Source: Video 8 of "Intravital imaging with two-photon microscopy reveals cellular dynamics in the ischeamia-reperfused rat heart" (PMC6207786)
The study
The authors hold the surface of the beating heart still with a suction stabiliser in anaesthetised, ventilated, open-chest rats, and film the front wall of the left ventricle by two-photon microscopy, with and without a period of blocked blood supply.

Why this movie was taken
It follows heart tissue through an ischaemia/reperfusion protocol. A balloon in a suture loop around the left anterior descending coronary artery is inflated to block it, then released. The rat is a transgenic Lewis rat expressing GFP ubiquitously; cardiac myocytes appear green. Red is injected Texas Red-dextran (70 kDa), which shows blood flow in the small vessels. Single merged view; the last usable frame is labelled "15-minute reperfusion". Clips were acquired at 15 frames/s and play in real time, but the protocol is not shown continuously and no running clock is evident. The length of ischaemia in this movie is unclear. The supplement mentions an orange tracking point; it is not evident in the two frames checked. Scale bar 100 µm.

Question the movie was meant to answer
Do heart-tissue motion, blood flow, and the green and red signals change during ischaemia and reperfusion, and if so how and where?

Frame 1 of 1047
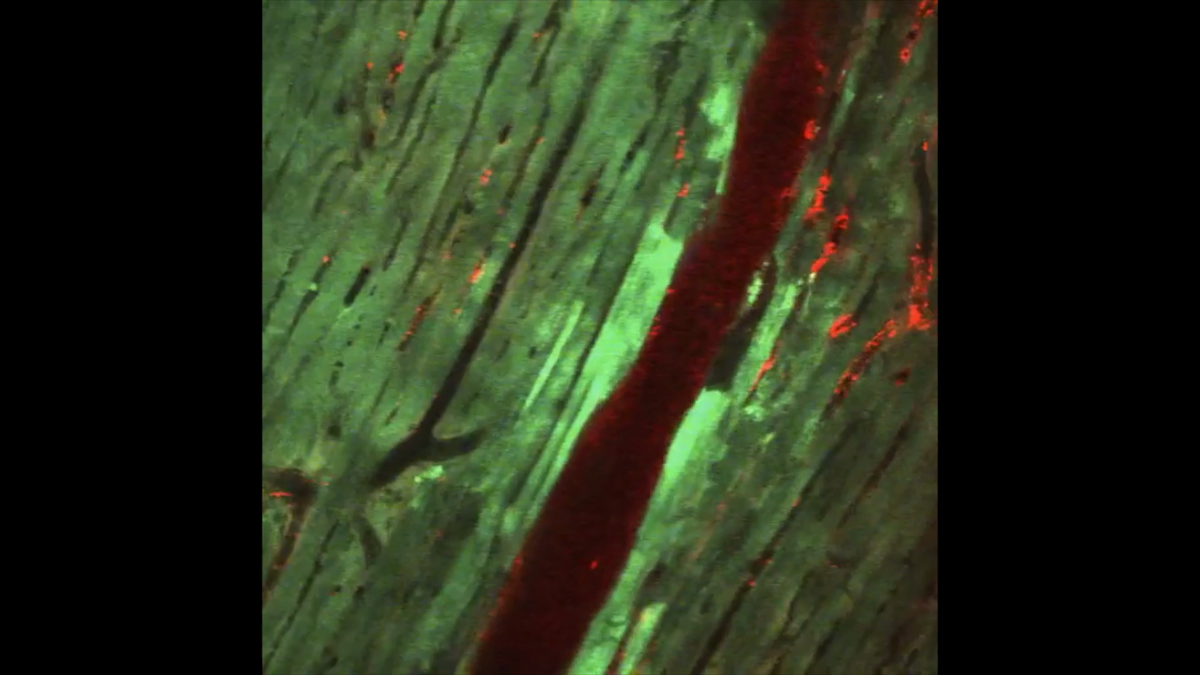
The front wall of the left ventricle is a sheet of aligned, electrically coupled cardiac myocytes that shorten with each beat. Their near-continuous oxidative metabolism depends on capillaries running alongside them. Blocking the left anterior descending artery cuts that supply; in hearts generally, contraction weakens within seconds to minutes as oxygen runs short and acid and phosphate build up. Release restores oxygen, but can leave myocytes stunned or injured and small vessels leaky or plugged. The movie tests whether motion, flow and both signals follow this course.

Here the GFP-expressing myocytes lie in parallel, with sharp fibre outlines and no obvious gross disruption. A few beside the large vessel are much brighter, probably because GFP content varies between cells. Texas Red-dextran fills that vessel's lumen dimly and evenly within a well-defined border, so there is no obvious leak; its width and thin-looking wall suggest a vein, though this is a guess. Narrow dark channels between fibres, and one branching channel, are probably small vessels carrying little detectable dextran. Bright clumps outside the lumen may be dextran taken up by perivascular cells, or autofluorescent granules.

This is probably baseline, but nothing labels it so, and one still frame cannot show beating or flow.

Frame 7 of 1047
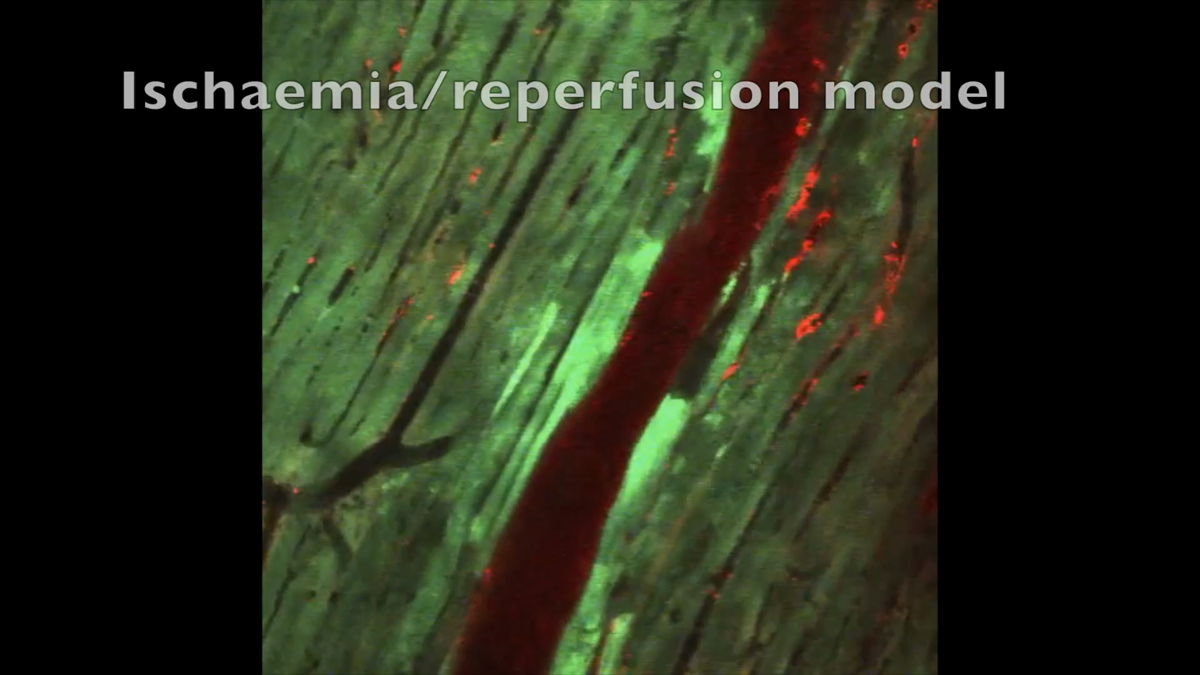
The myocardium is beating, so this wall is still contracting. Over roughly 0.2 s the fibres and the large vessel shift together, almost return to their starting position, then shift again. That back-and-forth speed fits the rat heartbeat, though the ventilator may add slower movement, and two strokes are too few to give a rate or to tell contraction from relaxation.

Some of the motion carries tissue through the imaging depth. The branching channel, interrupted by myocytes at first, joins into one continuous tube, while some clumps beyond the large vessel drop out of view. Its smooth, connected course supports a small vessel, although a lymphatic would also lack dextran. The changes in large-vessel width are therefore not evidence of constriction.

Texas Red-dextran stays inside the large vessel, and the brighter myocytes keep their GFP, so neither leak nor cell injury is apparent. Flow cannot be judged from the evenly filled lumen. The title names the model, not the stage, so baseline remains a probable reading.

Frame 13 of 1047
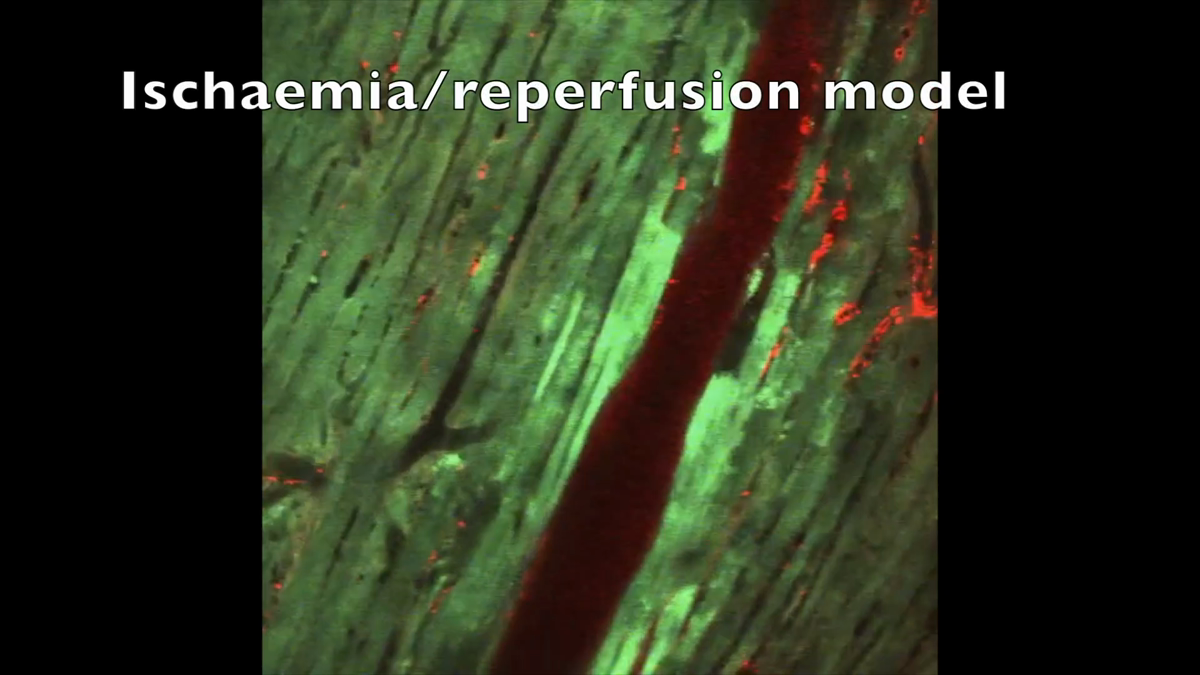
The ventricular wall is still beating, and the tissue is cycling between depths rather than changing. An apparent pause at the start of this interval is one repeated image, so it is not diastolic rest. The myocytes and large vessel then shift abruptly together and finish close to where they were at the very beginning. Such a jump fits a contraction or relaxation stroke, although the phase is unknown. Mid-jump, vessel and fibres bend together, probably because the tissue moved while each image was scanned line by line, so the vessel's apparent bulge is not dilation.

The branching channel is again interrupted by myocytes, as at the start, and the bright deposits beyond the large vessel reappear. That return supports movement through depth, and argues against fresh dextran leakage or clearance. Those deposits now form a forked line beside a narrow dark channel, which strengthens the perivascular reading without identifying the cells.

Dextran stays within the large vessel and the bright myocytes keep their GFP, so nothing yet indicates ischaemia.

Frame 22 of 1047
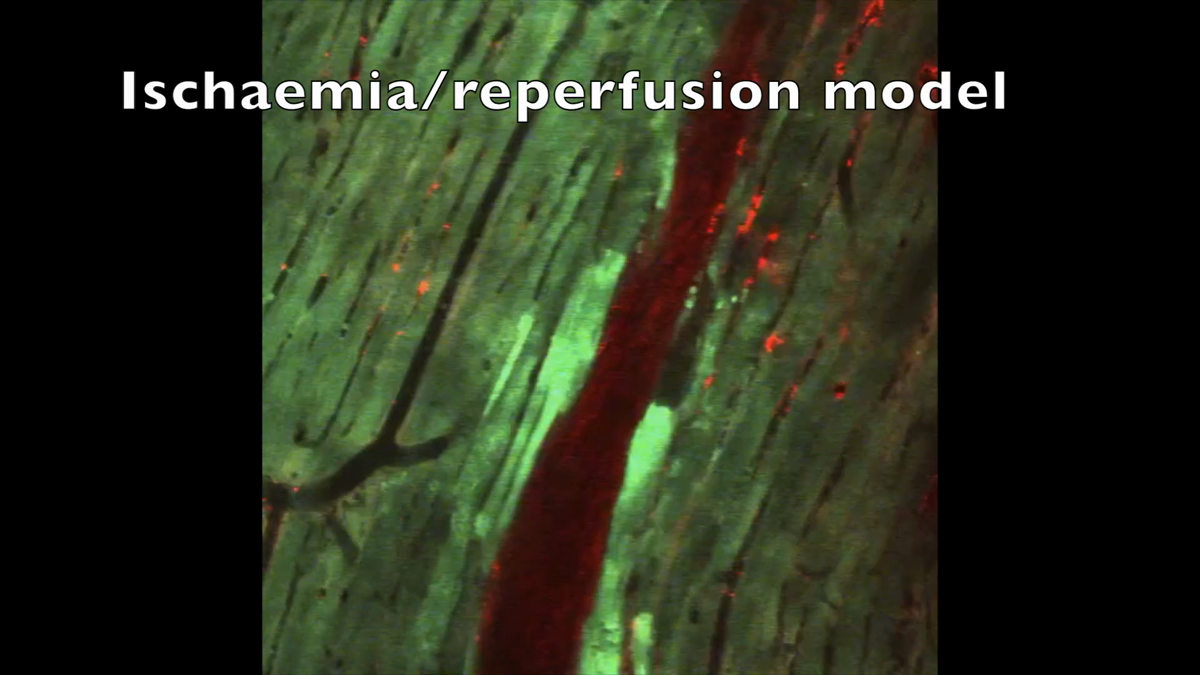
The myocytes are still driving the wall through a repeated cycle. Over about 0.3 s, the fibres and large vessel move away, snap back within roughly one image, then move away again to nearly the same place. The wall is therefore alternating between recurring phases rather than drifting to a new resting place. Rat hearts commonly beat several times a second, and fewer than three images per beat cannot by themselves separate systole from diastole.

Each phase brings back the same anatomy. When the tissue is displaced, the branching channel joins into a small tree, the forked deposits drop out, and the large vessel looks narrower and its dextran more mottled. Probably the imaging plane then cuts the lumen nearer its edge; red cells excluding dextran could add to the mottling, but it does not measure flow.

Such close repetition argues against progressive weakening, swelling or leakage here. The small tree still shows no clear dextran, so its identity remains open.

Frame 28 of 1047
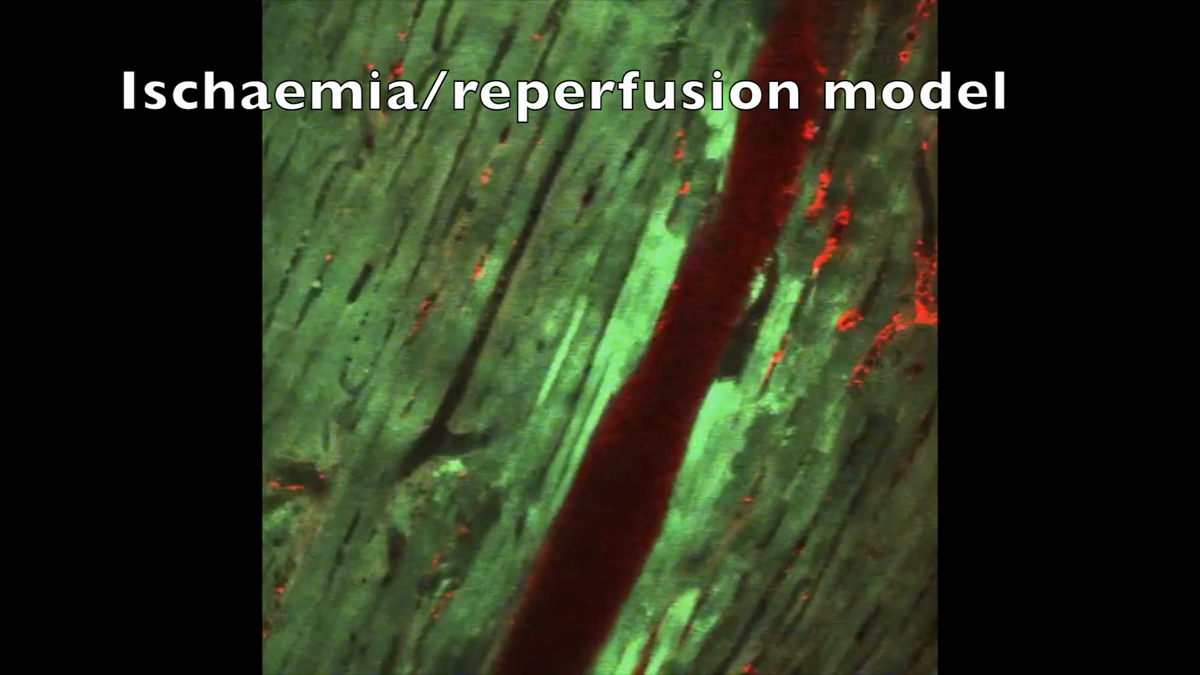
The myocytes carry the wall out of one phase and back again, returning the large vessel, bright fibres and forked deposits almost exactly to where they were one beat, about 0.2 s, earlier. The images take 1/15 s each, and from their line-by-line displacement the wall beats about 5.6 times a second, a normal pace for an anaesthetised rat. The side-to-side stroke is roughly 47 µm even under the stabiliser. Just before the last return, a single image holds both phases: its upper part shows the displaced anatomy, while its lower part, scanned later, already shows the interrupted branching channel of the other phase. The fast part of the stroke takes about 30 ms, as expected when electrically coupled myocytes act nearly together. It could be contraction or relaxation.

One very bright myocyte beside the vessel keeps a blunt end against a dark segment in every phase. That may be an intercalated disc meeting a low-GFP myocyte, though the dark segment could be a small vessel. GFP and dextran show no lasting change, so brisk baseline beating remains likely.

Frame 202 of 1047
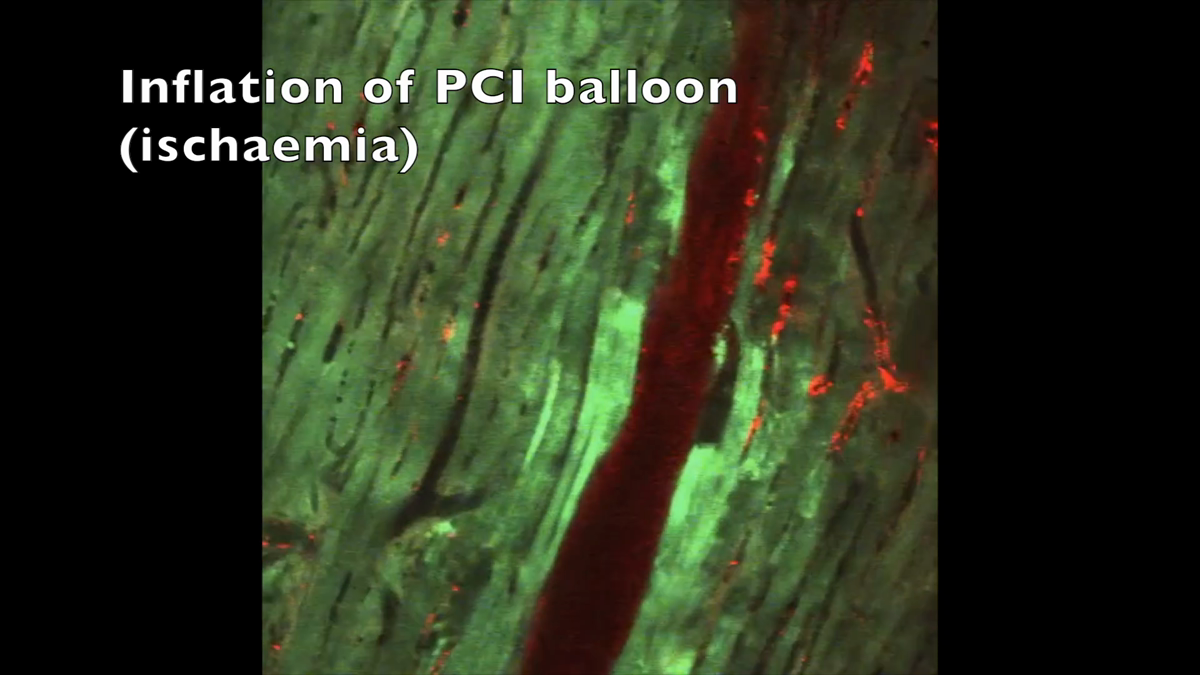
The myocytes are still moving the wall now that the protocol has reached balloon inflation, but their stroke has shrunk. The fibres and large vessel swing about 33 µm from side to side, against about 47 µm at the start, while the beat stays near 5.6 per second. The wall has also begun to creep along the fibre direction, by some 35-40 µm. In hearts generally, falling oxygen and accumulating phosphate and acid weaken shortening within seconds to a minute or so, which would fit. However, both changes began a few seconds before the inflation caption appeared, so either the caption trails the event or the tissue was settling under the stabiliser. Passive pull from neighbouring muscle also means the stroke does not measure local force.

The bright myocytes keep their GFP and blunt ends, and the dark segment between two of them persists, giving no sign of swelling or membrane rupture. Texas Red-dextran stays in the large vessel, mottled and narrower in some phases, as before inflation. A filled lumen could hold flowing or stagnant plasma, so flow loss remains untested.

The branching channel and forked deposits can appear together, so my earlier description of them as strict alternatives was too simple.

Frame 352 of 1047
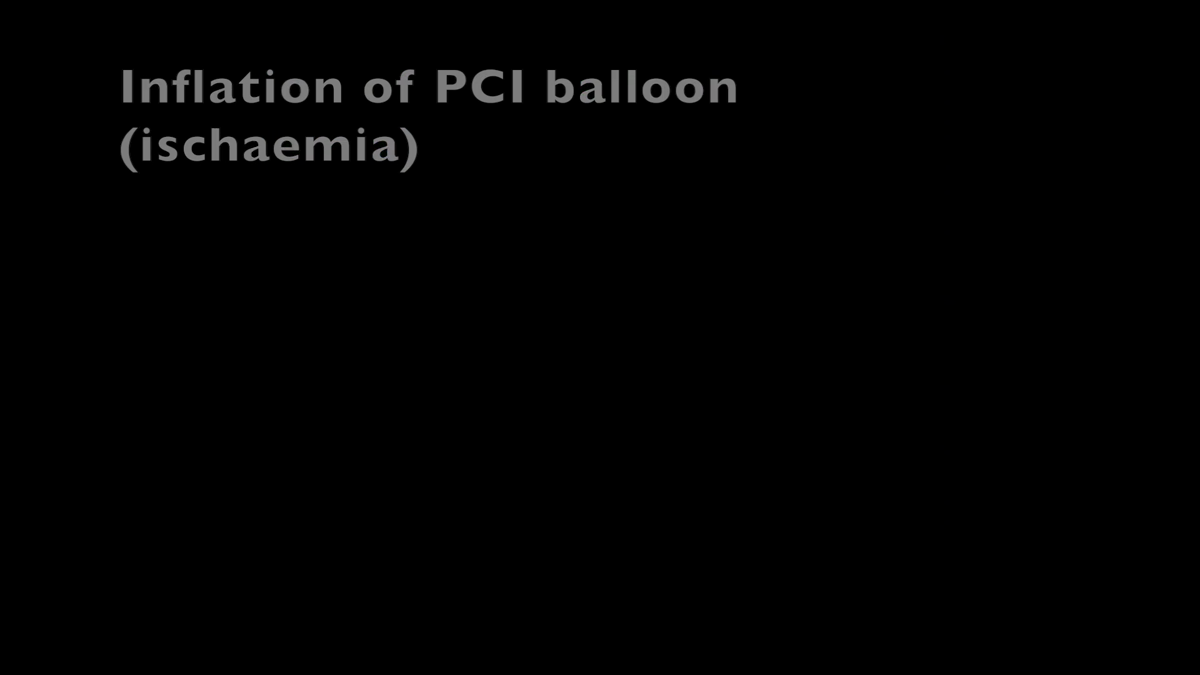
The myocytes kept moving the wall through the rest of this inflation clip, about 5 s, with a steady but reduced stroke. The side-to-side swing holds near 30 µm and the beat near 5.6 per second, so no further weakening shows in these seconds. Meanwhile the large vessel, the bright myocytes and the forked deposits keep creeping along the fibre direction, ending some 30 µm beyond their place at the last note. An unperfused patch that generates less force can be stretched by its neighbours, which could move the surface this way; tension from the inflated balloon on the suture, or slow slip under the stabiliser, would look the same.

The myocytes hold their GFP until the end, as expected: in other hearts, membrane rupture generally needs tens of minutes of ischaemia. Acidosis can dim common GFP variants sooner, but no such dimming stands out. Dextran still fills the large vessel without evident leak, which does not show whether blood is moving.

The final loss of both signals is an editing fade that also dims the caption, not tissue death or emptied vessels. The next clip may follow an unseen gap.

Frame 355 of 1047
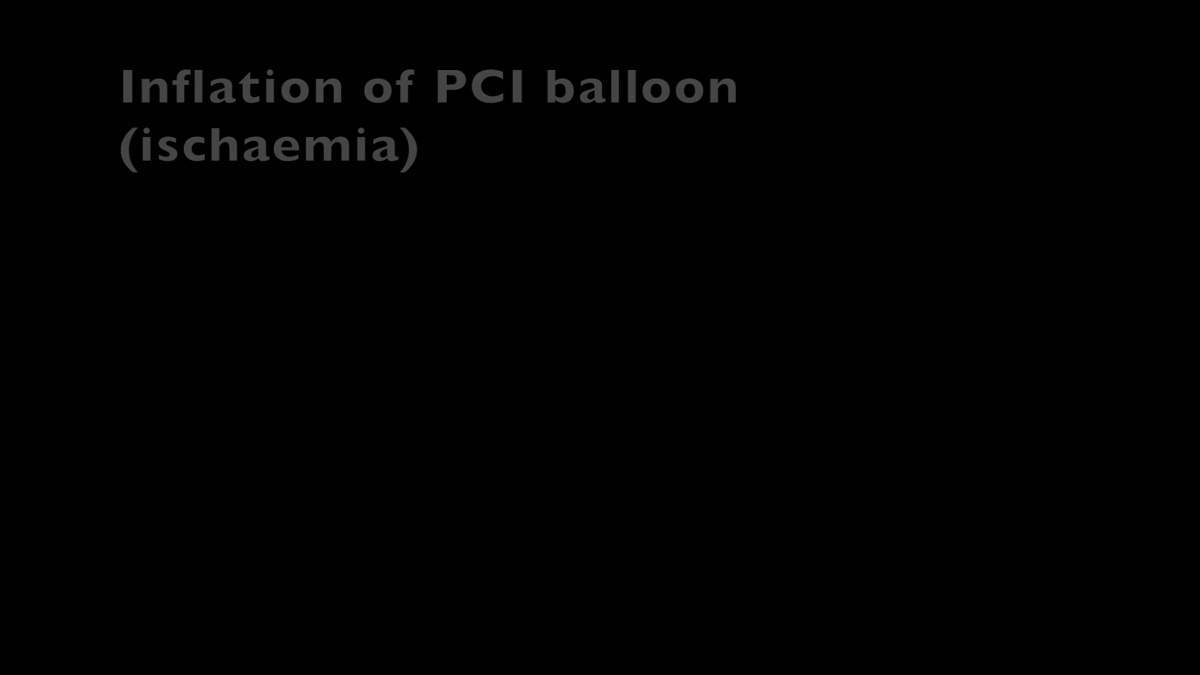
The myocardium is out of view in this interval, so nothing can be read about its beating, flow, GFP or dextran. Only the inflation caption remains, dimming further over about 0.1 s, which supports the earlier reading that the signals were lost to an editing fade.

The cut matters because the tissue's state may move on unseen. If occlusion continues across it, myocytes in other hearts use up phosphocreatine within minutes, lean on glycolysis and become acidic, and shortening weakens long before membranes rupture. The inflation clip showed a reduced stroke and a creep along the fibres, but no GFP loss or leak. When tissue returns, the useful comparisons will be the size and repeatability of the wall's stroke, how far the wall has moved along its fibres, the GFP of the brightest myocytes, and whether dextran is still confined to the large vessel. Any difference could have arisen during the gap, so it could not be timed.

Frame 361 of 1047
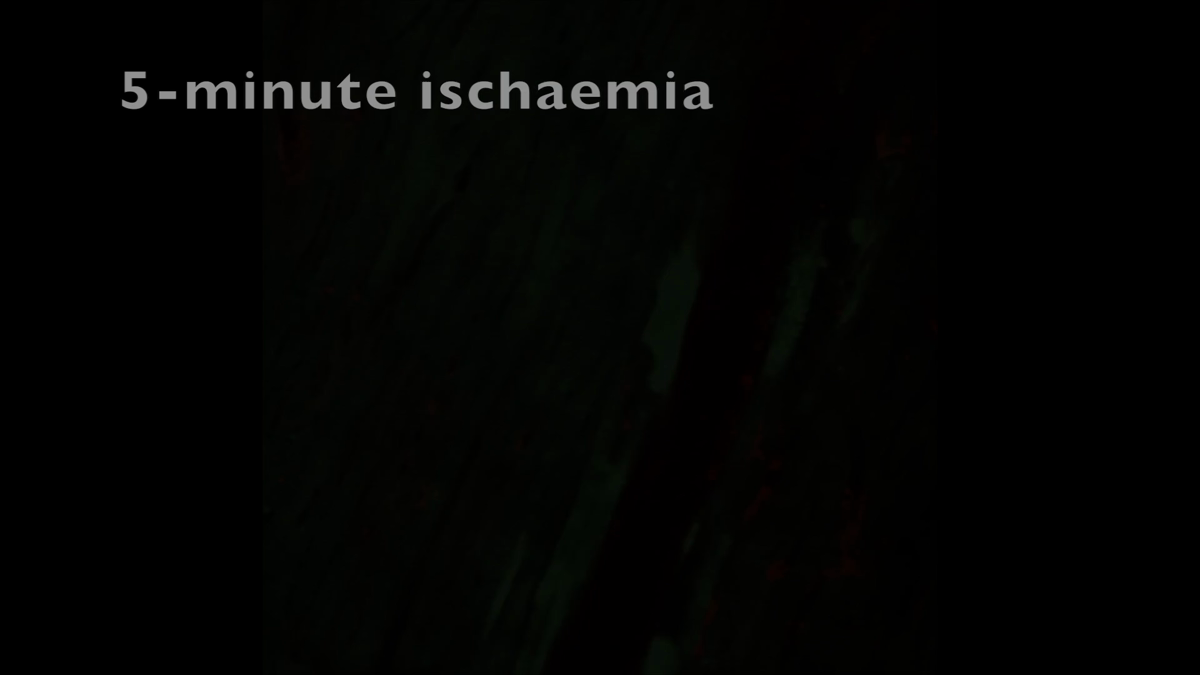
The myocytes are now labelled as five minutes into ischaemia, so minutes of occlusion probably passed unseen during the cut. How many is uncertain, because the study's companion movie shows these same images as 15-minute ischaemia. In other hearts, an unperfused region by either time has spent most of its phosphocreatine, is acidifying and contracts weakly, yet its injury is still largely reversible and its membranes mostly intact.

During the gap the wall has slid about 120 µm along its fibres, in the direction of the earlier creep. A notched bright myocyte, before near the edge of view, and a speckled one across the vessel now flank the lumen, while the blunt-ended myocyte sits at the far edge. These cells are still GFP-rich and uninterrupted, which fits survival. The slide could reflect stretch of weakened muscle, pull from the balloon loop or slip under the stabiliser.

The signals are only beginning to fade in, so their dimness does not show GFP quenching by acid or a loss of dextran, and the dark lumen does not show emptying. The few visible images are too brief to say whether beating has weakened.

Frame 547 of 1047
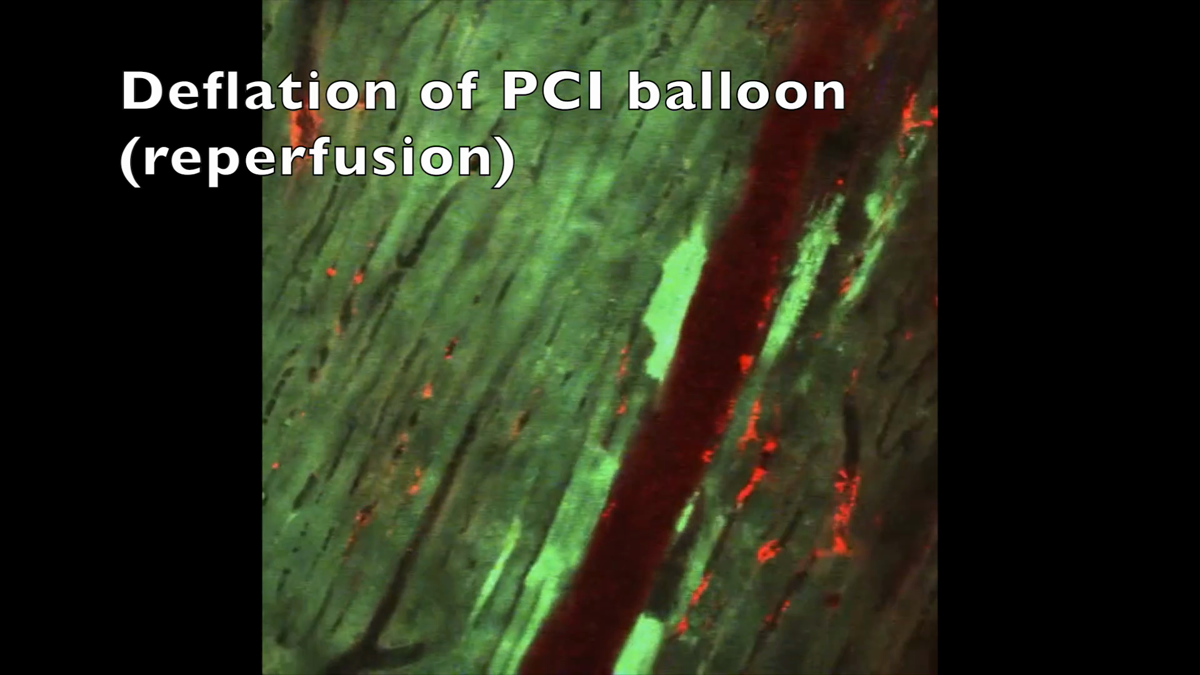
The myocytes have reached balloon deflation still moving the wall, with a somewhat smaller stroke than during inflation. Through the clip labelled five-minute ischaemia the side-to-side swing stays near 27 µm, against about 30 µm before the cut, at about 5.8 beats per second. The wall also holds its displaced position throughout that period. About 2 s after the deflation caption appears, the swing rises slightly to about 30 µm and the wall starts to slide back along its fibres. That timing suggests release of the balloon or the first returning flow, although the companion movie still labels this moment ischaemia. The small rise is not proof of recovered force, because neighbouring muscle also pulls.

The brightest myocytes keep their GFP and their places beside the vessel. The notch in one deepens and shallows as the tissue shifts in depth, so it is not blebbing. With no obvious loss of these cells, there is no sign yet of membrane rupture.

Texas Red-dextran remains within the large vessel at unchanged brightness. Bright specks appear in its lumen for single images, both during ischaemia and after the caption, so its contents probably still move. The branching channel stays dark, so its reperfusion is not shown.

